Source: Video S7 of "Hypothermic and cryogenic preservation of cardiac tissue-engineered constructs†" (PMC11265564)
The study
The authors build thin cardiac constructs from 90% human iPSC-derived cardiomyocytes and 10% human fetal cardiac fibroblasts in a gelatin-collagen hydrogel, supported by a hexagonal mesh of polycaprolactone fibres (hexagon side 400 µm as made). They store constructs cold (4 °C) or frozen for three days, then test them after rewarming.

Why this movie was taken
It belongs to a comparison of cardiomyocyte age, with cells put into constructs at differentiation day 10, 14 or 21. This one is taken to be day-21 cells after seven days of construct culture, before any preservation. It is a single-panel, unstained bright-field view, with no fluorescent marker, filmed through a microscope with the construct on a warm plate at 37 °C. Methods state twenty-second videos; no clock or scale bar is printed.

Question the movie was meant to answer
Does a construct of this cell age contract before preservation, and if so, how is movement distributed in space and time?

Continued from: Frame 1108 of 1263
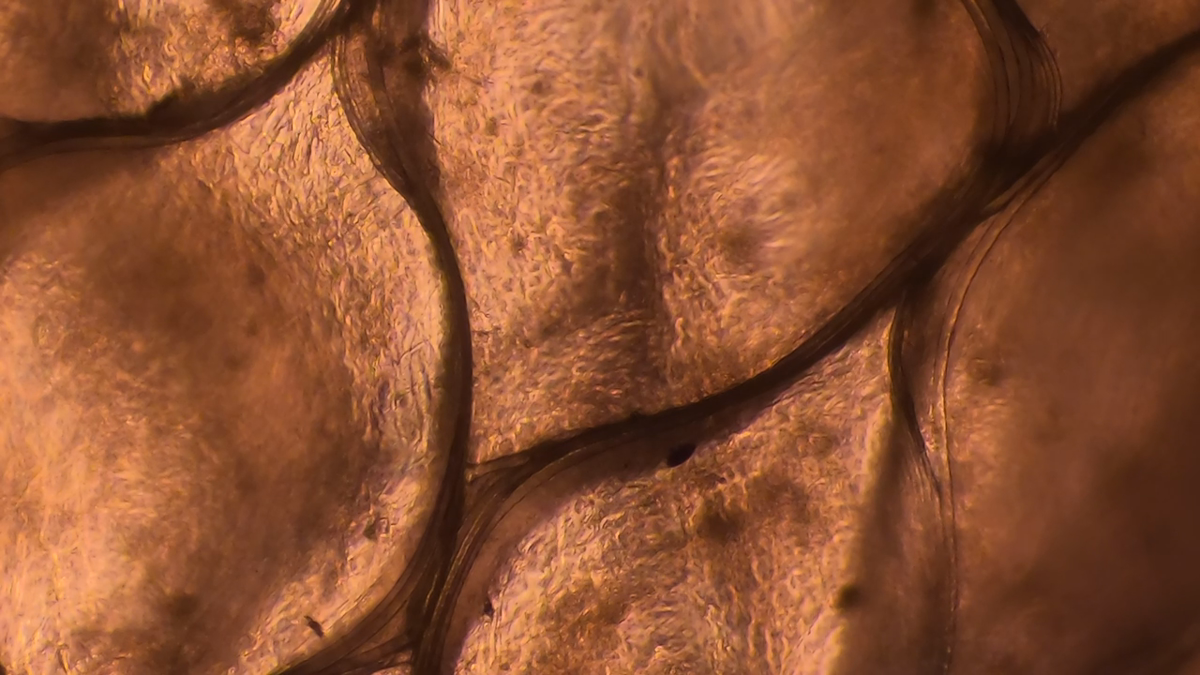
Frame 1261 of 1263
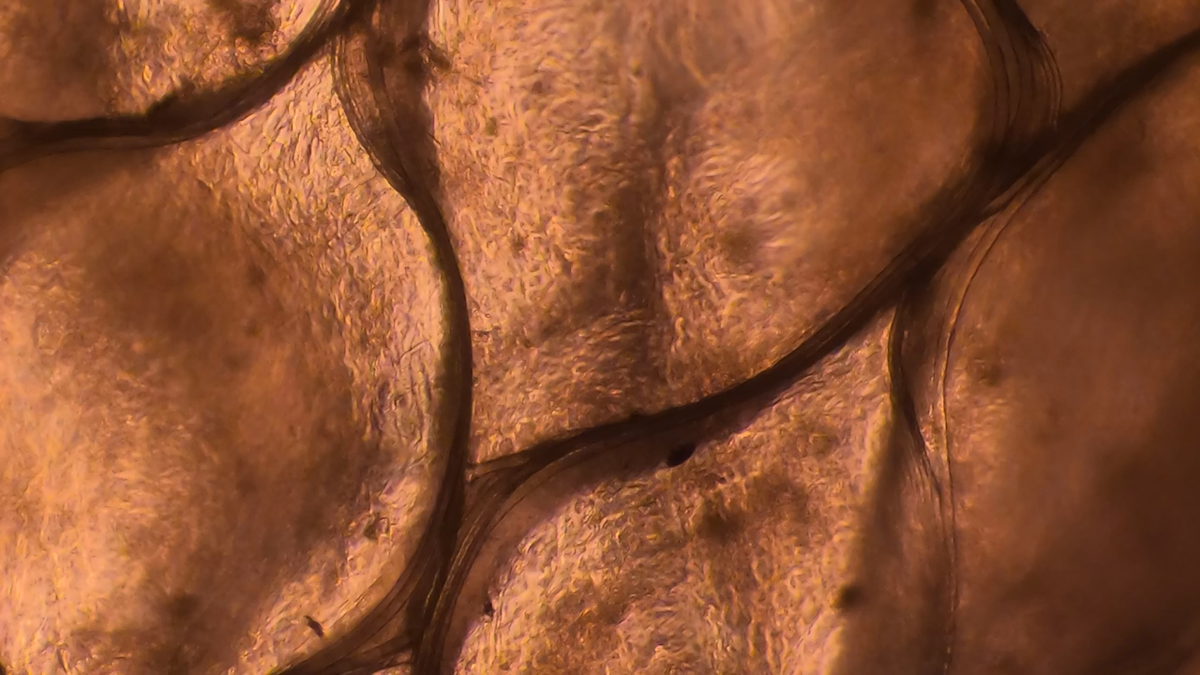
The left-pore patch beats twice before the recording ends, near frames 1174 and 1234, the second after only about 1.0 s on the assumed twenty-second clip. The lower-pore spot twitches near frames 1162 and 1228. Cells beside the curved bundle, the aligned cells of the central pore and the lower fibres do not contract, but the rounded cell now lies about 3 µm farther from the bundle than at the start, with a smaller outline.

For the movie's question, this construct does contract before preservation, but only in scattered groups with their own rhythms, not as one tissue. The patch averages about 40 beats per minute and the spot about 53. Poor electrical coupling, silent or weak cells between the groups, and cell composition are the main explanations. Cell age might contribute, but the day-21 label is inferred and one clip cannot test it; pacing with calcium imaging would separate failed conduction from cells that cannot respond.

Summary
Human iPSC-derived cardiomyocytes beat when an action potential admits calcium, sarcoplasmic reticulum release amplifies it, and myosin pulls on actin. Gap junctions can spread excitation, while the gelatin-collagen gel and polycaprolactone mesh resist shortening. Here, dense tissue reaches the fibre bundles, but only scattered groups of cells contract and most of the visible tissue stays still.

Times assume the clip lasts twenty seconds. A patch about 120 µm across, at the base of the left pore, is relaxing at frame 1 and then beats 13 times (peaks from about 1.4 s, frame 88, to 19.5 s, frame 1234). Its flanks draw together by about 1-2 µm and each twitch stays above half its height for about 0.2 s. Intervals average 1.5 s, about 40 beats per minute, but range from about 1.0 to 2.0 s. A spot about 20 µm across in the lower pore twitches more regularly, about every 1.1 s (frames 85-1228). Fainter rhythmic movements, probably weak beats, occur near the bundle in the lower pore and in a ring-shaped cell in the left pore. The rounded cell beside the curved bundle changes shape slowly from about frame 350 onward while its neighbours do not.

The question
The movie answers it: the construct contracts before preservation, but locally and out of step. Delays between the left-pore patch and the lower-pore spot vary from none to about 1 s, so no fixed wave links them. Neither rhythm appears in the central pore, along the curved bundle or in the mesh. In the videos listed as day-14 cells before preservation and day-21 controls three days later, movement reaches across several pores, so local beating is not a limit of the method. Very weak twitches or movement in blurred tissue could still be hidden here. Stillness does not show lost excitability, because voltage, calcium and force were not measured. The day-21 label is inferred from file order, and one clip cannot link the pattern to cell age.

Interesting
1. At least two groups about half a millimetre apart keep separate rhythms. Sparse gap junctions, as reported in other iPSC-cardiomyocytes (PMC9031673), or non-muscle cells between them could isolate each pacemaker. Confidence is high for the separate rhythms, low for the cause. Image calcium across the field, pace one group, and stain connexin 43, cardiac troponin T and vimentin.

2. The patch beats at nearly constant strength while its intervals vary about twofold. Competing pacemakers or impulses that sometimes fail to enter the patch could do this. Confidence is high for the timing, low for the mechanism. Record voltage at the patch and its edges, and block the pacemaker current.

3. The rounded cell shifts about 3 µm away from the curved bundle and shrinks in outline within seconds, which is fast for crawling. It may be a loosely held cell that tilts, rounds or blebs. Confidence is moderate for the change, low for its nature. Label membranes and follow the cell in three dimensions with a death marker.

